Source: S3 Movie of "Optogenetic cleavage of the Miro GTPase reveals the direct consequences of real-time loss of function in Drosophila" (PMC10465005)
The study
Miro is a mitochondrial outer-membrane GTPase that helps link mitochondria to kinesin and dynein motors. The authors built Split-Miro, a version made of two halves held together by the LOV2-Zdk1 protein pair. Blue light separates the pair, so the N-terminal functional part leaves the mitochondria while the short C-terminal anchor stays on them. They use it to study acute loss of Miro in cultured cells and in flies.

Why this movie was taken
It follows mitochondria in Drosophila S2R+ cells during sustained cleavage. Cells carry mCherry-Split-MiroN (not shown) and EGFP-tagged Split-MiroC, which marks the mitochondria (grey). The 488-nm laser both images EGFP and cleaves Split-Miro, so cleavage is under way throughout the recording. Live confocal imaging at 25°C, single panel, about 1 frame per second; the printed clock runs from 1 to 367 s. No scale bar is visible, and the caption does not say whether cytochalasin D (used in some experiments to induce cell processes) was present.

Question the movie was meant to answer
What, if anything, happens to the mitochondria while Split-Miro is being cleaved, and over what time?

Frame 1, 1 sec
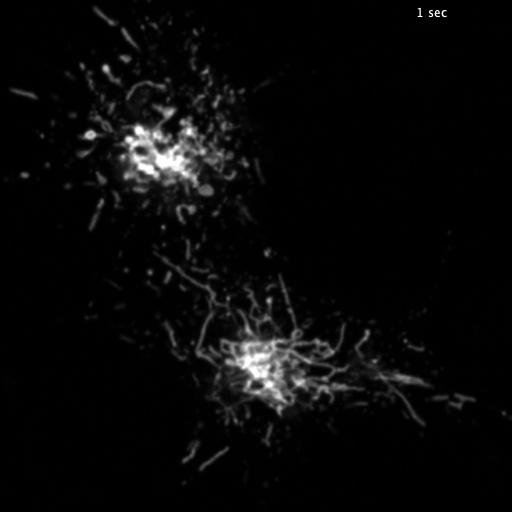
Two neighbouring S2R+ cells are probably in view, each with mitochondria crowded into a central, presumably perinuclear, mass and others spread toward the periphery. Mitochondria normally keep this layout by balancing kinesin-1 transport toward microtubule plus ends against dynein transport toward minus ends, while fusion and fission set their length. Miro, anchored in the outer membrane by its C-terminal tail, helps couple both motors through adaptors such as Milton, and its calcium-binding EF hands and GTPase domains lie in the N-terminal part. Blue light opens LOV2 and frees Zdk1; in a companion recording of the same construct the N-terminal part is already leaving the mitochondria by 2 s and spreads through the cytoplasm within seconds. EGFP-Split-MiroC stays behind, so it reports where mitochondria are and what shape they have, not cleavage itself.

At 1 s, this is close to an uncleaved baseline, unless focusing light started release earlier. The lower cell has long, branched tubules radiating from its centre, including one reaching toward its neighbour and several running out along a likely process; their straightness suggests microtubule tracks. The upper cell already holds mostly short rods, dots and a few swollen or ring-shaped mitochondria, so fragmentation there cannot be blamed on this recording's cleavage. The lower cell's extended tubules therefore offer the clearest test of whether losing Miro changes motility, tension or shape.

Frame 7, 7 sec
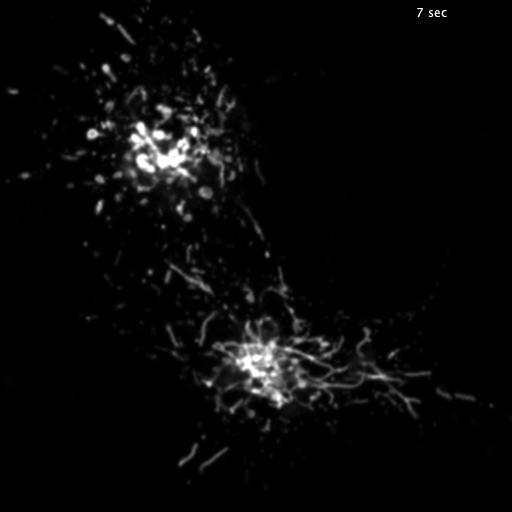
Mitochondria are still moving and reshaping quickly in both cells, so a few seconds of blue light have not stopped transport. Between the cells, a thin mitochondrion lengthens and advances toward the lower cell, probably pulled along a microtubule by motors still attached or attached independently of Miro.

Other mitochondria shorten. In the lower cell, the long branched tubule toward its neighbour loses its junction around 4 to 5 s, leaving an outer piece, whose tip has drawn inward, and a separate inner piece. That could be fission or a pulled-apart connection, though a middle segment leaving the focal plane would look similar. In the upper cell, a peripheral rod contracts into a stub, and a hook closes briefly into a ring before compacting. Such recoil fits tubules losing motor tension, but routine dynamics could produce it too.

The lower cell keeps its overall radial layout, including the tubules in its process, so there is no network-wide collapse yet.

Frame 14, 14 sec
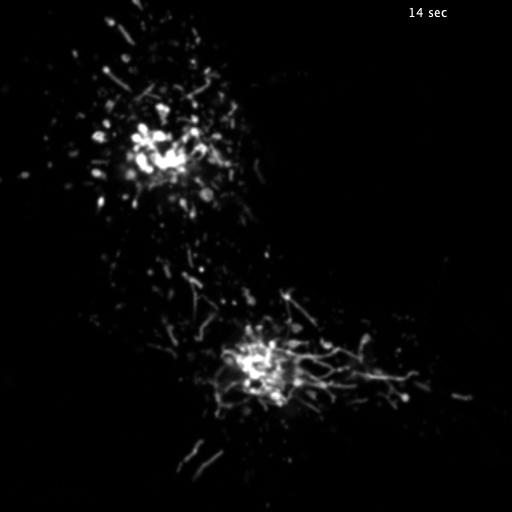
Mitochondria in both cells still extend as well as retract, so about 14 s of light has not abolished directed movement. In the upper cell, a tubule grows out of a bulbous mitochondrion, and another is drawn from the central mass behind a bright tip. Thin tubules led by a compact end suggest motor pulling, either by Miro not yet released or by Miro-independent motor attachment.

In the lower cell's process, the balance tips inward: the forked tubule end pulls back into a rounded bulb, the neighbouring straight tubule shortens and bends at its tip, and a separate fragment shifts toward the cell body. This fits loss of outward pull as Miro's N-terminal part leaves, but dynein runs or ordinary elastic recoil would look the same.

Between the cells, the thin mitochondrion that had advanced now withdraws and fades, perhaps partly leaving focus. Nearby, a thick rod shortens while a thin tubule extends from it toward the lower cell. The radial layout persists, but the network is already thinning: both cells have lost about a sixth of the peripheral tubule length they had at 1 s.

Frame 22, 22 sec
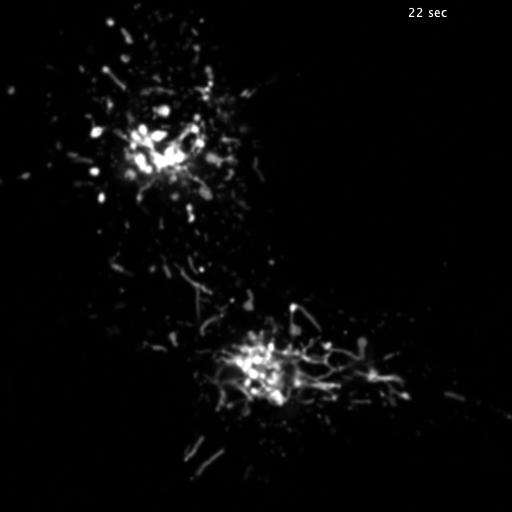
Shortening now outweighs extension in both cells, while the lower cell's radial network remains connected. The main tubule in its process draws its bent tip back toward the cell body, and a thick, bright node forms along it, as if membrane from the retracting tubule is being gathered there, though overlap could also brighten it. Farther out, a detached fragment also shifts slightly inward. On the side facing the neighbour, a bulb-tipped tubule is reeled in with its arms still attached, so this is retraction without visible fission. Lost kinesin pull would permit this recoil, but dynein or normal fluctuation could produce it too.

Short mitochondria are also compacting: a rod beside the lower cell becomes a blob, and a V-shaped one in the upper cell folds into two beads. Directed extension has not ended, however. A rod between the cells lengthens, and a swollen mitochondrion in the upper cell becomes teardrop-shaped, with a tail toward the central mass. At 22 s, each cell has lost about a quarter of its peripheral tubule length, so a response with the timing expected of acute Miro loss is already under way, even though it is partial.

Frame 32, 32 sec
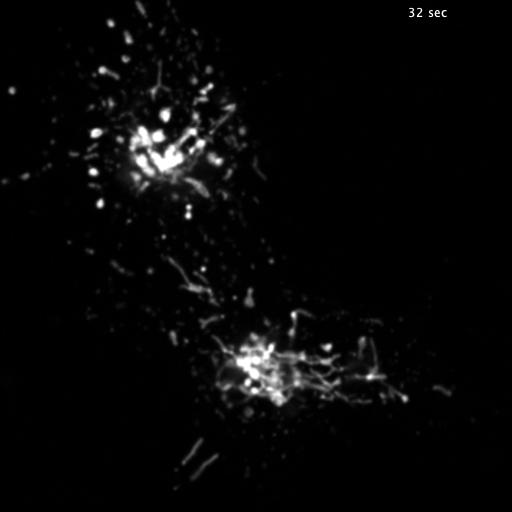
Mitochondria are still being pulled in both directions at 32 s, so motor-driven movement survives sustained light even as the lower cell's network draws in fast. In its process, the main tubule's outer arm shortens and the detached fragment shifts further toward the cell body. The bright node also sends out a new thin side tubule, probably pulled along a crossing microtubule, so it is more than a passive heap of recoiled membrane. Two straight rods on the cell's other side slide slightly outward.

In the upper cell, the teardrop-shaped mitochondrion loses its tail and rounds up by about 27 s, then stretches again by 32 s, arguing against irreversible loss of tension. Nearby, one tubule retracts into the central mass while another elongates at the periphery. Between the cells, a branched tubule withdraws one arm while its main shaft lengthens toward the upper cell.

Remaining Miro or Miro-independent motor attachment could sustain this. Any one retraction is weak evidence for cleavage, because tubules also extend. The sum is stronger: more than a third of the lower cell's peripheral tubule length, and about a quarter of the upper cell's, has gone since 1 s.

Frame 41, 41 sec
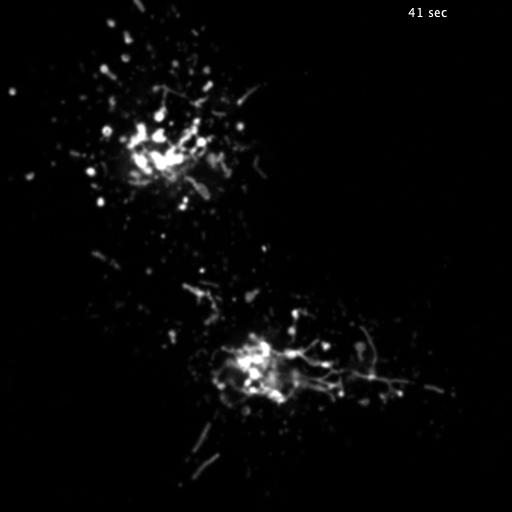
Mitochondria at 41 s still switch between retraction and extension, and the lower cell's loss of tubules pauses: about two-thirds of its peripheral tubule length at 1 s remains, unchanged since 32 s. In its process, the main tubule's outer arm lengthens again and the side tubule stretches farther, while the detached fragment still edges inward. On the cell's other side, one straight rod slides back toward the cell body as its parallel neighbour stays put. Such independence suggests local motor engagement on each organelle rather than one cell-wide pull.

Shape is equally reversible. In the upper cell, a compact mitochondrion unfolds into a zigzag, and a swollen one draws out a thin tail that meets a fine tubule, perhaps fusing or just crossing. A peripheral rod also appears farther out, probably carried there. Another mitochondrion becomes a ring, and the lower cell's bulb-tipped tubule thins between two beads, without clear division. Between the cells, the branched tubule withdraws its shaft toward the lower cell.

Many tubules facing the neighbour are already gone, so some motor coupling has probably been lost, but enough remains, or is replaced, to keep drawing tubules out.

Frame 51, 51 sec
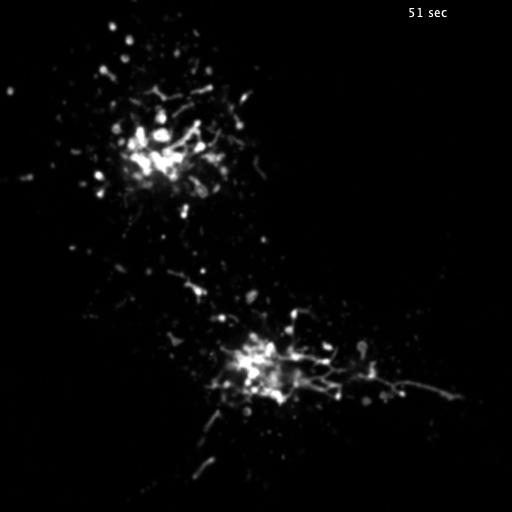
Outward pulling prevails in the lower cell's process at 51 s, so long-range transport there has not been lost. The main tubule's outer arm advances and, by about 46 s, appears continuous with the detached fragment; their far end then continues outward. End-to-end fusion followed by motor pulling would explain this, although overlap can mimic fusion. Meanwhile, the side tubule that had been growing collapses into a short, thick stub, probably because its tip lost its motor grip. Thin tubules also shoot out beneath the central mass at about 44–45 s and are gone by 49 s, and on the cell's other side a straight rod slides toward the cell body.

Connections also part. Between the cells, the branched mitochondrion draws into a thin bridge toward the lower cell, then leaves a separate beaded piece; opposing pulls or fission could do this. A short rod that lay beside it slides along it toward the upper cell. In the upper cell, a bulb loses its tubule and rounds up, while the teardrop mitochondrion's tail first lengthens, then retracts.

Local growth does not offset what was lost earlier: peripheral tubule length is nearly 40% below its 1 s value in the lower cell and about a third below in the upper. Cleavage could cause this net shortening, but light stress could too.

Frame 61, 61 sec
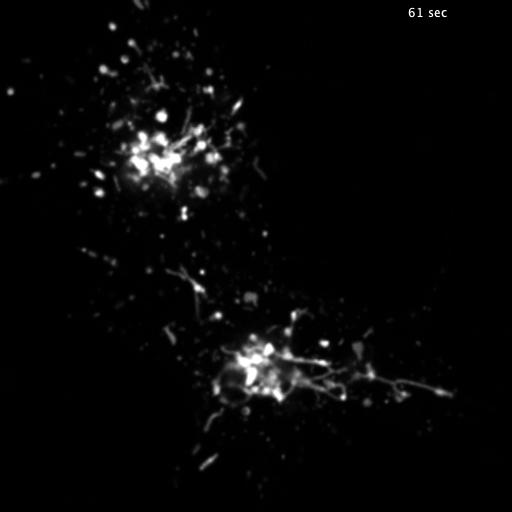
Mitochondria a minute into sustained light still grow, recoil and reconnect in both cells, so directed pulling persists. Between the cells, the branched mitochondrion extends a long, thin tail toward the lower cell, and its opposite end joins or overlaps a neighbouring tubule. In the upper cell, a mitochondrion near the central mass throws out a thin tubule by 58 s that is gone by 61 s, the brevity expected if motors grip a track and then let go, although it may have left focus.

Compaction occurs alongside this. The upper cell's teardrop mitochondrion rounds into a sphere by about 56 s, and a peripheral rod shrinks to a blob. In the lower cell's process, the long tubule holds its reach until about 59 s, then its tip draws back slightly and swells behind the end. A tubule curls into a small loop nearby, and a wider thin loop appears beside the central mass, probably a slack or track-guided tubule. The far rod slides further inward.

The process keeps its tubules, but elsewhere around the lower cell few radial tubules remain, and its peripheral tubule length is about 40% below the start. What survives is local, not the whole layout.

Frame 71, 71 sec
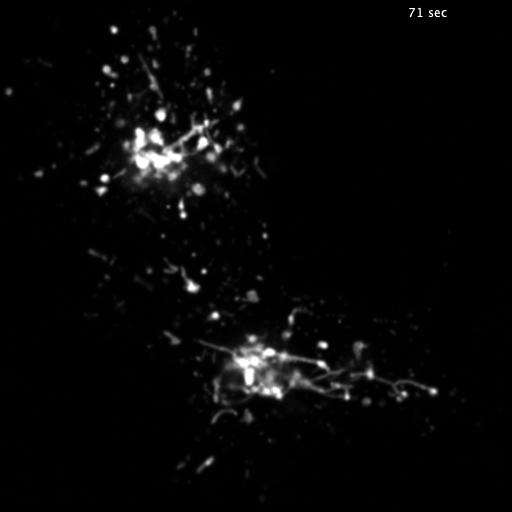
Mitochondria in both cells still make fresh extensions at 71 s, so pulling on their membranes continues. The lower cell sends a thin, straight tubule from its central mass toward its neighbour by about 66 s. Meanwhile, in its process, the long tubule draws in mostly before 66 s, then largely holds, its tip ending as a bead. That pause suggests a new motor grip or tether rather than unopposed recoil. A slender rod below the central mass bends into an arc, as a slackened or curved-track mitochondrion would.

Between the cells, the branched mitochondrion shoots an arm toward the upper cell by 62–64 s while still holding its tail toward the lower cell, so it is stretched from both ends. Both arms then shorten and the tail is gone by 71 s, as the body thickens. A side branch appears separated, by fission or a thin link lost from view.

In the upper cell, a branched tubule seems to touch a peripheral rod at 66 s, but the link is gone by 68 s and the rod rounds up. Such brief contact could be transient fusion or mere crossing.

These extensions do not restore the network: about 45% of the lower cell's peripheral tubule length at 1 s has gone, and 40% of the upper cell's, a lasting change in both cells.

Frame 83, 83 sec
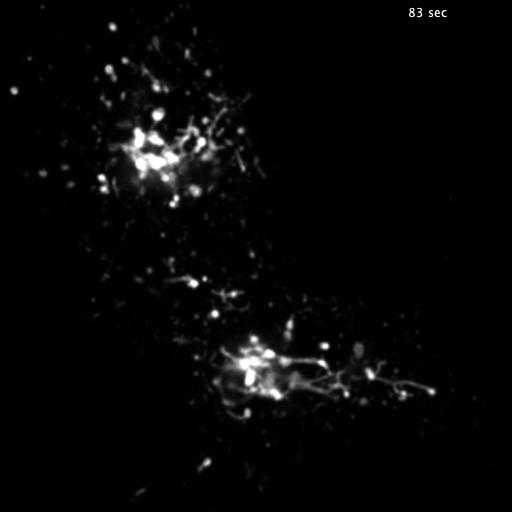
Mitochondria are still carried outward after more than 80 s of light, most plainly beyond the lower cell's body, where a faint, slender rod runs away from the centre from about 75 s on while its brighter neighbour mostly stays put. Such a persistent run implies motor pulling, probably kinesin, through remaining Miro or another adaptor.

Compact shapes also reopen. Between the cells, a rounded mitochondrion unfolds from 73 s, curls, then becomes branched by 83 s. In the upper cell, the peripheral rod that had rounded up stretches straight by 79 s and by 81 s lines up with a tubule from the central network, by fusion or overlap.

The lower cell's tubule toward its neighbour withdraws, while the arc beneath its centre meets a bulb and forms a hook, another possible fusion. Its process keeps its reach, but the link inward from the bright node is lost, by fission or defocus, as a side branch grows. Rounding is therefore still reversible.

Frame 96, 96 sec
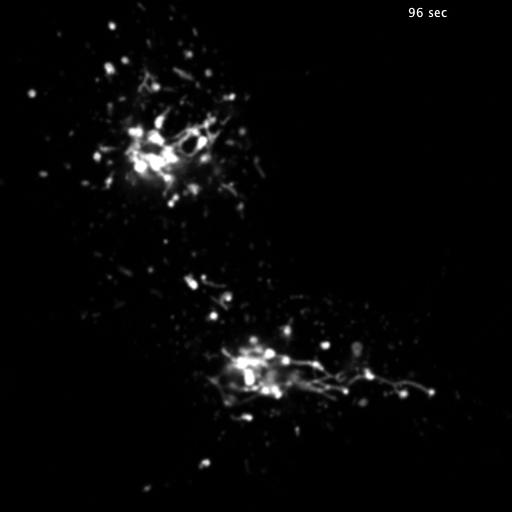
Mitochondria in both cells still make fast directed runs and new tubules at 96 s, although more shapes compact than open in this interval. In the upper cell's periphery, a bead jumps inward between about 87 and 89 s and then stops, as expected of a short motor run, probably dynein-driven. The sphere beside the central mass becomes a teardrop, sends out a thin tubule by 94 s and partly withdraws it. Nearby, another mitochondrion bends and throws a long arm toward the centre, gone by 96 s.

Compaction is more widespread: a straightened peripheral rod shrinks to a bead, both mitochondria between the cells draw in their arms, and the lower cell's far slender rod shortens and turns back. Below that cell's centre, the bulb separates from the arc, so any fusion was brief. In its process, side branches retract, but the bright node's inward link returns by about 89 s, making defocus or rapid refusion more plausible than lasting fission.

The process keeps its reach while the rest shrinks: about half of the lower cell's peripheral tubule length at 1 s is gone. Its mitochondria have also slowed. In the first 30 s about one in five that could be followed shifted clearly within 9 s; since 60 s, about one in sixteen does. The upper cell's are still about as mobile as at the start.

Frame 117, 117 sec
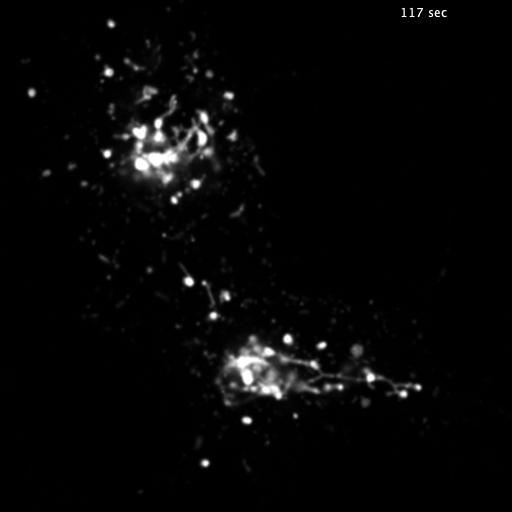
Mitochondria are increasingly settling into compact, tailless shapes by 117 s, as tubules would if less motor pull opposed their membrane tension. Around the upper cell's central mass, several irregular bodies become smooth spheres and the branched mitochondrion above it bunches up. Beyond the lower cell's body, a rod stretches at about 99 s, then rounds by 107 s, while the slender rod runs back toward that cell. Gradual Miro release could explain this, but the 488-nm light itself can stress mitochondria and promote rounding; without an uncleaved control, the movie cannot separate these.

In the lower cell's process, the long tubule's tip draws in gradually while the neighbouring bead stays put, suggesting a local anchor. An inner tubule becomes beaded, without clear division.

Pulling continues, however. In the upper cell, a bulb and a separate fragment become linked by a thin tubule by 113 s, through extension and possibly fusion. Between the cells, a bead sends a tail toward the lower cell by 110 s, loses it, then appears joined to a neighbouring tubule.

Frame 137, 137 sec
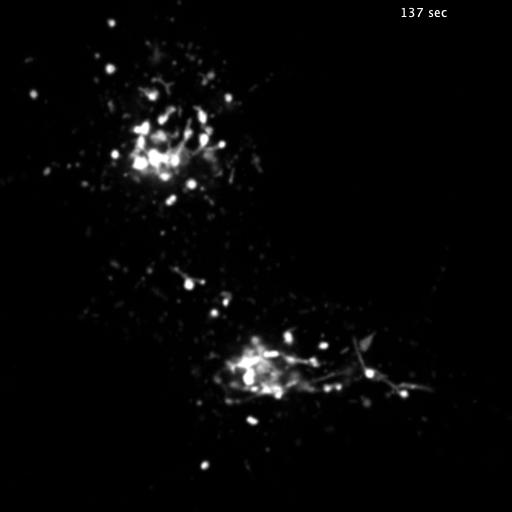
Mitochondria can still be pulled into thin tubules at 137 s, so the rounding seen by 117 s was not a point of no return. In the lower cell's process, the bright node sends out a straight side tubule by 134 s, while a nearby rounded mitochondrion is drawn to a point. At the far end, the terminal bead then gives way to a thin tubule reaching farther outward, probably pulled by kinesin through remaining Miro or another adaptor. Toward the cell body, the node's link looks lost or out of focus again.

Compaction continues beside this. In the upper cell, a tubule arching from the central mass lets go at its outer end at about 130–134 s and recoils into a club, as a tubule freed of its anchor would. An irregular body above it rounds up, yet a peripheral fragment moves inward and becomes a stalked bead by 127 s, perhaps through fusion. Between the cells, the tubule joining two mitochondria separates by about 124 s. Motor coupling may be weakening, but it is clearly not absent.

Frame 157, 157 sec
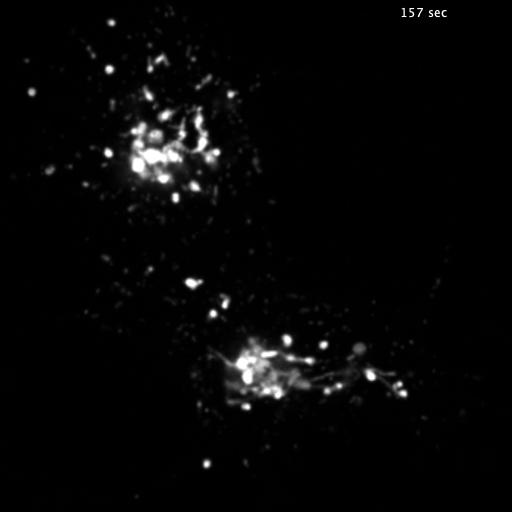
Tubules at the cells' edges recoil quickly over this interval while new links form near the upper cell's centre, so network remodelling outlasts more than 150 s of light. In the lower cell's process, the terminal tubule seen at 137 s shortens step by step and is gone by about 142 s, leaving beads at the tip. The nearby pointed mitochondrion rounds into a sphere faster, by 139–140 s, and stays round, as membrane would when a local pull is released. The node's side tubule disappears more slowly, and the mitochondrion between the cells has absorbed its long arm by 147 s.

In the upper cell, by contrast, a thin tubule arches from a bulb beside the central mass by 144 s, briefly seeming to close a loop. Two neighbouring bulbs then become an upright beaded chain, probably through fusion, though overlap is possible. The lower cell also extends a thin tubule from its centre away from the process, and a rod below it moves inward after 150 s, perhaps by dynein.

By 157 s, only about a third of the lower cell's peripheral tubule length at 1 s remains, and about half of the upper cell's. Outward reach has been largely lost, but some motor coupling remains.

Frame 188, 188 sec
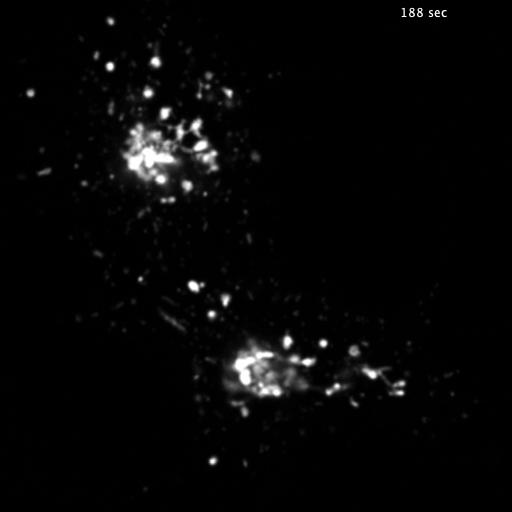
Long-range transport still operates about three minutes into sustained light, but has become rare. The thin tubule extended by the lower cell's centre detaches by about 165 s and travels outward until about 178 s, then turns partly back toward that cell. Kinesin followed by dynein, engaged through remaining Miro or other adaptors, would explain such a run and reversal. Below the upper cell's central mass, a faint tubule lengthens until 173 s, moves slightly outward, then shortens and draws back after 178 s. Most neighbours hold still: about one in twenty mitochondria in the lower cell shifts clearly within 9 s, against one in five during the first 30 s, and about one in ten in the upper cell.

Other mitochondria keep compacting. Above the upper cell's mass, a bent mitochondrion and a nearby rod become spheres by about 173 s, while a bead beside the mass moves in and merges with it or overlaps it, probably by dynein. The beaded chain links to the adjacent tubule by 173 s, making a ring that persists to 188 s, so fusion is likelier than a passing overlap.

In the lower cell's process, the fine inward links fade, by retraction or defocus, but its tip splays into short prongs and keeps its reach. Total peripheral tubule length has stopped falling since 157 s.

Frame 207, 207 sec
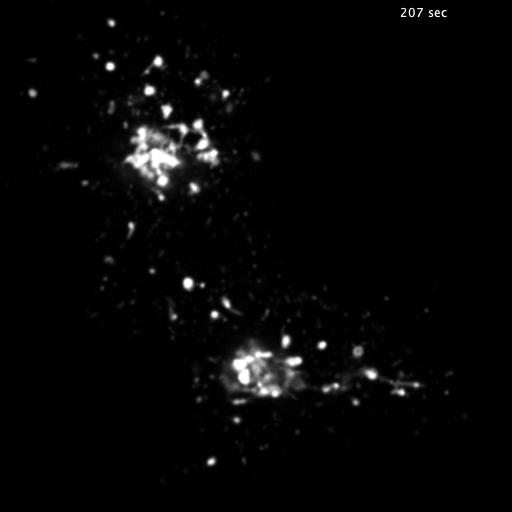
Mitochondria under tension still stretch and then recoil within seconds, so pulling on their membranes continues past 200 s. Below the upper cell's central mass, a short mitochondrion moves outward and by 191 s is drawn into a thin tubule around a bead. Tails extend from both sides of the bead until about 201 s, as opposing motors or one motor working against a tether would produce, then collapse into a comma by 207 s. Beneath the lower cell's centre, another mitochondrion throws a tail outward by 197 s and loses it by 201 s.

Rounding is again reversible for some: a peripheral rod in the upper cell becomes a bead by 191 s, moves inward, then stretches by 207 s. In the lower cell's process, one prong shoots outward after 204 s. Nearby, however, a rounded mitochondrion now looks hollow, a curled ring or swollen sphere, perhaps from light stress. Motor pulls persist but are often brief, compatible with partial Miro loss, though not proof of it.

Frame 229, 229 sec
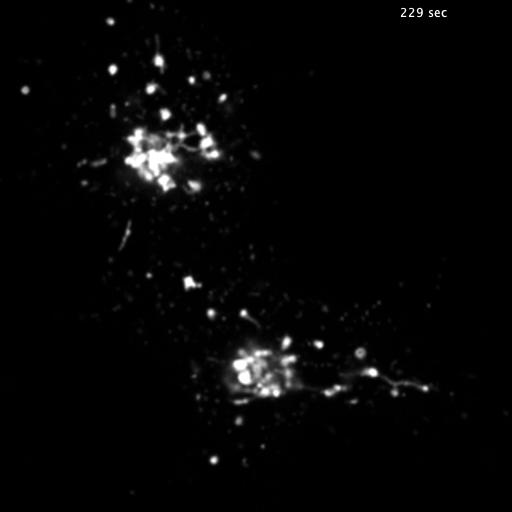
Mitochondria still undergo repeated pulling and recoil at nearly four minutes of light, often from both ends. Below the upper cell's central mass, the comma-shaped mitochondrion redraws tails on both sides by 214 s, shortens by 218 s, then stretches, shortens and stretches again by 229 s while staying near the same place. Opposing motors, or one working against a tether, could produce this tug-of-war. A peripheral bead in that cell likewise grows tails both outward and inward by 225 s, then largely withdraws them.

In the lower cell's process, the prong shoots farther outward by 211 s, then its beaded tip creeps back until 229 s. Fast extension followed by slow retraction fits motor pulling, then resisted recoil.

Net transport also persists: between the cells, a mitochondrion extends a tail toward the lower cell before its body follows, and the upper cell's peripheral rod moves inward, probably by dynein. The hollow mitochondrion stays hollow, so that change is at least not fleeting. Coupling remains, whether through residual Miro or other adaptors.

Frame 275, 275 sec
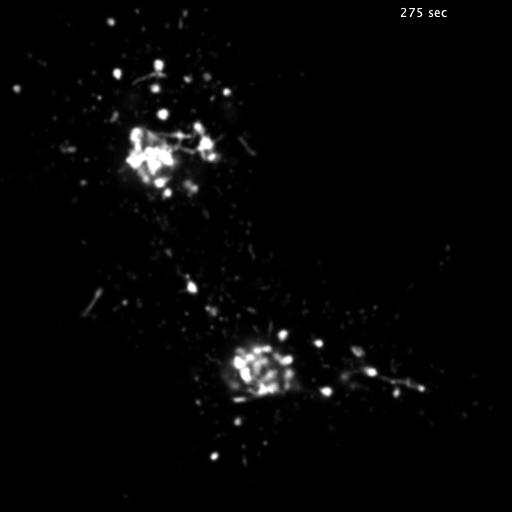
Long outward runs are still possible more than 230 s into sustained light. Below the upper cell's central mass, the double-tailed mitochondrion travels away from that cell by 237 s, then shortens, lengthens and shortens again with little further net movement. Its earlier tug-of-war therefore gave way to transport, as if outward motors, probably kinesin, briefly won or a tether released. Between the cells, a bright mitochondrion sends out a short tail at 233–241 s, rounds up by about 246 s, then sends a thin tail the other way, toward the upper cell, from about 252 s. A neighbouring tailed one moves into the lower cell by about 235 s, probably by dynein.

In the lower cell's process, the inner beaded tubule contracts into a sphere by about 252 s and loses its visible link to the centre, yet the long tubule keeps nearly all its reach. The hollow mitochondrion becomes an oval by 275 s, so its shape was not fixed; this weakens irreversible swelling as an explanation.

Near the upper cell's edge, one bead repeatedly throws out thin tails in different directions: two at once at 231 s, one outward at 246–256 s, one to the side at 262–275 s. Its body barely moves, as if motors pull on several tracks while the bead is held. Compaction remains patchy, and pulling continues through residual Miro or other adaptors.

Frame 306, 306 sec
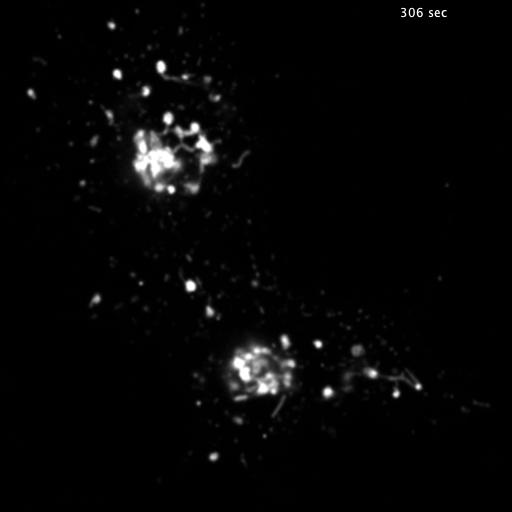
Mitochondria still build connections after five minutes of light, so tubulation and probably fusion outlast the patchy compaction. In the upper cell, a thin tubule spans from the outer cluster to a mitochondrion below it by about 294 s and persists to 306 s, while a compact sphere above the mass gains a stalk toward the network by 291 s. Near the edge, two beads share a bridge by 280 s. It is lost after 291 s, and the outer bead's tail then reaches sideways toward other beads, as motors finding another track might produce. A peripheral bead runs inward, fastest before 280 s, probably by dynein; another stretches by 285 s, then compacts again.

The lower cell briefly sends a straight tubule toward a bead at the base of its process at 280 s, and later a rod leaves its centre. In the process, the tip extends beyond its bead from about 293 s, reaches farthest at about 299 s and withdraws by 306 s, leaving a fold: a pull lasting several seconds, then recoil. The formerly hollow mitochondrion is a dim, round body again, which keeps swelling possible. Motor coupling therefore remains, through residual Miro or other adaptors.

